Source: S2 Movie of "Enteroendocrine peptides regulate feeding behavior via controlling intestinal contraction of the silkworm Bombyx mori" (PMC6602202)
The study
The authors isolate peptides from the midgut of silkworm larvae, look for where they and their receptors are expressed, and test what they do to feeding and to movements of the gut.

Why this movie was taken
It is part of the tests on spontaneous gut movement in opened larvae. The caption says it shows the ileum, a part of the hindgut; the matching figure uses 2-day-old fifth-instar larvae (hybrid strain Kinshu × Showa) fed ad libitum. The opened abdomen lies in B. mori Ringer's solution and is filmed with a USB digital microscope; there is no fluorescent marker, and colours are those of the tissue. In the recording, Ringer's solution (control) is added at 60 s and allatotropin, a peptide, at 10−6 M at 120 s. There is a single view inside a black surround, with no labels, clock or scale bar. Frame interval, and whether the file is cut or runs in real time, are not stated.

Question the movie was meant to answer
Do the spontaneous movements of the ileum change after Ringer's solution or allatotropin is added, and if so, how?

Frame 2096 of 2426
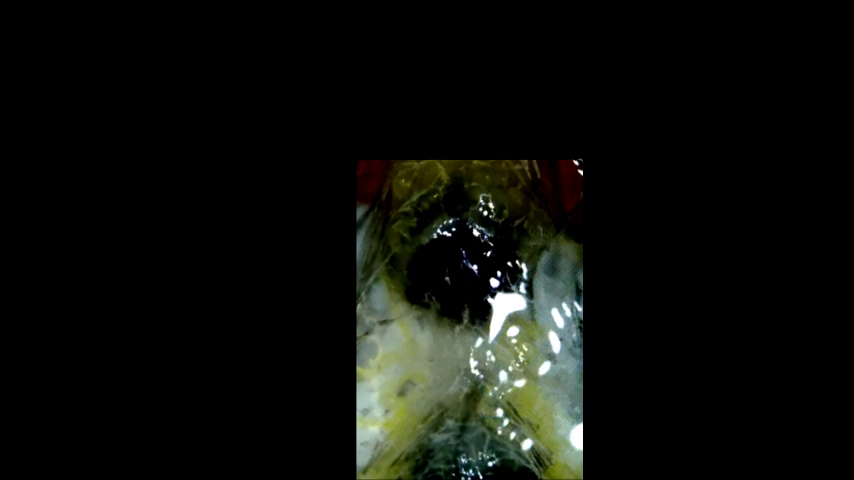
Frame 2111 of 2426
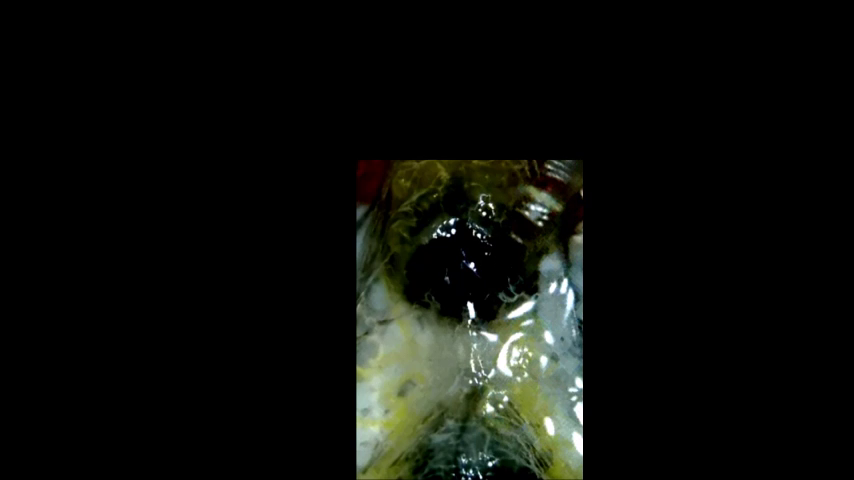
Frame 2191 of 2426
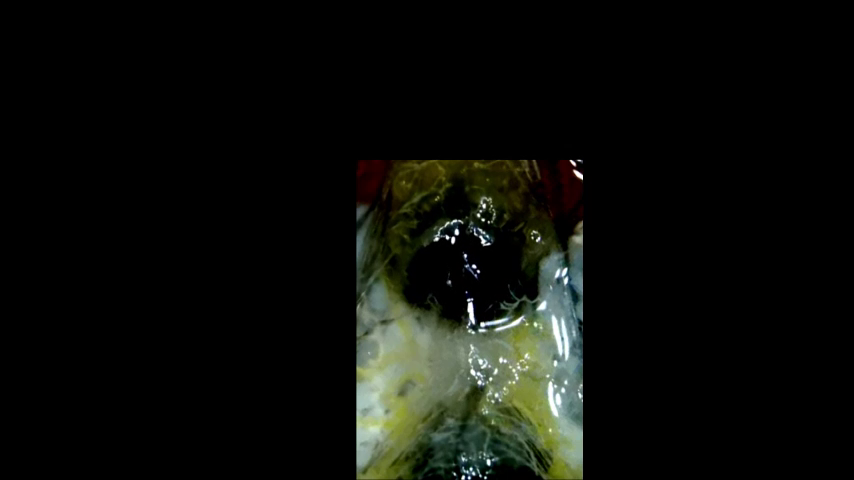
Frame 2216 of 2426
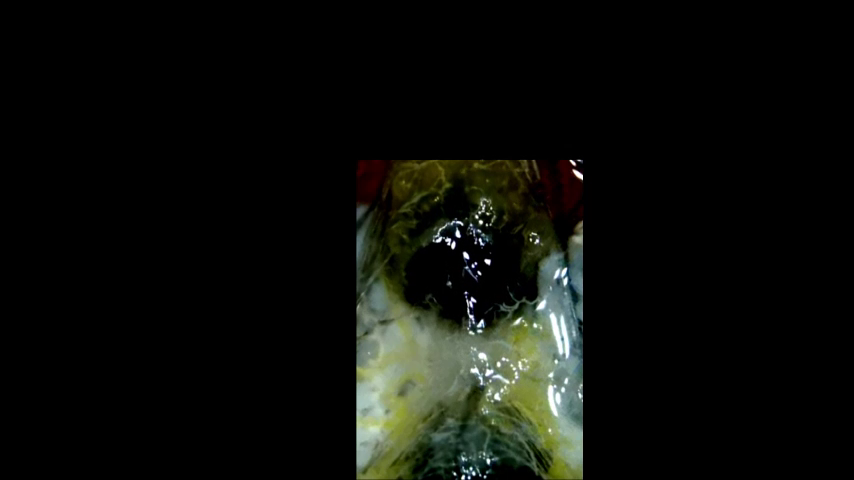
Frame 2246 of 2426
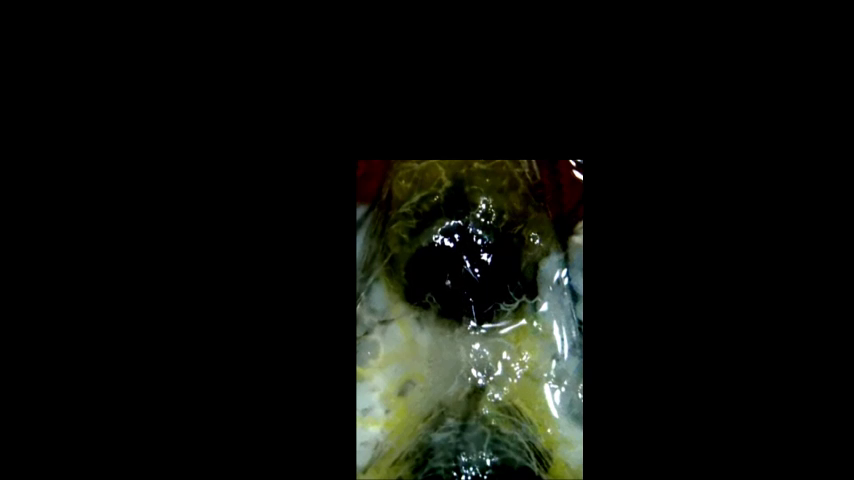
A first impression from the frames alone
Full beats become sparse within seconds of the second addition, but a late beat is still full. Notes: after the second pulse, full beats occur only near 2141 and 2321. That 180-frame gap is longer than any earlier one (about 75-90 frames in late control). Two weak, one-sided beats and over 2 s of near stillness lie between them. The kymograph shows the trachea oscillating regularly before the pulse and following a nearly flat line with few steps after it. Because the 2321 beat reaches both flanks and squeezes the throat, contractility survives, so initiation or spread is more likely to be affected than force. Allatotropin is often myostimulatory elsewhere, so reduced beating would be an unexpected direction, if this pulse is the peptide. The timing of the additions is inferred.

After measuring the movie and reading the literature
Gut peptide slows silkworm hindgut beats, as published
In the one silkworm hindgut filmed, beats become sparse after the second addition, taken to be the peptide allatotropin, and one late beat is strong on the left side only; the paper already reports this slowing.

This is one gut with one addition of peptide and about 11 s of record afterwards. It has no second Ringer's addition of its own, so cause cannot be tested here.

The ileum beats by drawing the dark sac backwards towards a constriction (inferred from Fig 5B). Late in the control period both flanks beat every 80 ± 5 frames, the right leading by about 11. Splashes start at 211 and 2076; their spacing fits the stated 60 s, so the second is very probably allatotropin.

The core of the finding holds. After it the left flank peaks only at 2151 and 2331. That 180-frame gap compares with 16 of 16 late-control intervals of at most 85, and 115-120 at most earlier.

Three details change. The late beat has a normal rise on the left (6.0 px) but relaxes less than usual; on the right it rises 4.2 px, against 6-8 in late control, and falls back 1.8. The weak beats between are small right-flank steps. And the flat tracheal line is a displaced position, not rest: the right stays above mid-level for 285 frames, against at most 40 between the splashes. 'Initiation or spread rather than force' therefore fits the left only, and is untested.

Several measurements speak against reading more into this. The left flank also changed rhythm around the Ringer's splash, following every second right beat (106 versus 53 frames) until about 760, a change that began just before the splash. The second splash was larger, came from the right, and that wall brightened. An image score that first suggested a held contraction also read high after Ringer's, while the flank was beating, so I dropped it. Left stillness is only modestly longer than normal rests (75 versus 50 frames).

The source paper reports the result: ileal frequency falls with dose, n=5, against a second Ringer's addition. Fig 5D, at a lower labelled dose, shows ordinary-height peaks returning after a quiet spell. Fig 4E shows both receptors in hindgut, and Fig 6E slowing in the oesophagus. The Discussion raises the opposite action in other moths, and PMC4405368, which I opened, says the same for Triatoma hindgut. Neither the slowing nor its direction is new.

What remains is a flank difference in 1 of 1 gut: small unrelaxed movements and a held displacement on the right. An early tonic contraction is possible, but displacement by liquid is a serious rival. I give the new reading 0.15.

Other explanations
1) Mechanical effect of a larger splash. For: larger disturbance; liquid could push the right flank; the left rhythm changed around the smaller splash too. Against: the right moved in beat-timed steps up to 2316, over 200 frames after the splash; far-right body wall did not shift; the published 0 M arm is unchanged. About 0.15 for the gap, 0.4 for the right displacement.
2) Optical artefact for the right displacement. For: that wall becomes brighter than in any control window (34-38 vs 28 at the 90th percentile); tracking match falls from 0.90 to 0.57-0.66. Against: trachea and glint ring move together while the body landmark does not. About 0.2.
3) Spontaneous rhythm change. For: the 2:1 to 1:1 change seen before any peptide. Against: then stable at 80 ± 5 for about 1,300 frames. About 0.05.
4) Repeated frames or a splice. Isolated duplicates occur throughout; no cut at the gap. Under 0.03.

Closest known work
Nearest opened: PMC6602202, the source itself. Same tissue, peptide and result. Left as new: only the flank difference, in 1 gut.
PMC4405368 (opened): states that in Triatoma allatotropin increases crop and hindgut contractions, only in previously stimulated tissue, and that it has no effect on the Rhodnius gut under basal conditions. Same peptide and organ, opposite direction.
Abstracts only: PMC5398552 (lists hindgut contractions among allatotropin effects), PMC6381147 (allatotropin neurons in Bombyx male ducts; other organ), PMC3390896 (other myoinhibiting peptides). Lacanobia and Helicoverpa foregut papers were not available; known through the source's citations.

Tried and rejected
Right-wall phase score: rejected as evidence of contraction after the check in a check, with and without brightness normalisation. Phase correlation failed from a library argument. Tracker at x140-150 jumped with glare. Lower-chamber movement about 1 px, too small to score the squeeze. Dark-sac area on the right is slightly smaller after the pulse (median 2870-3070 vs 3170) but exposed to brightness changes. S4 kymographs not scoreable. The search on conduction returned only cardiology.

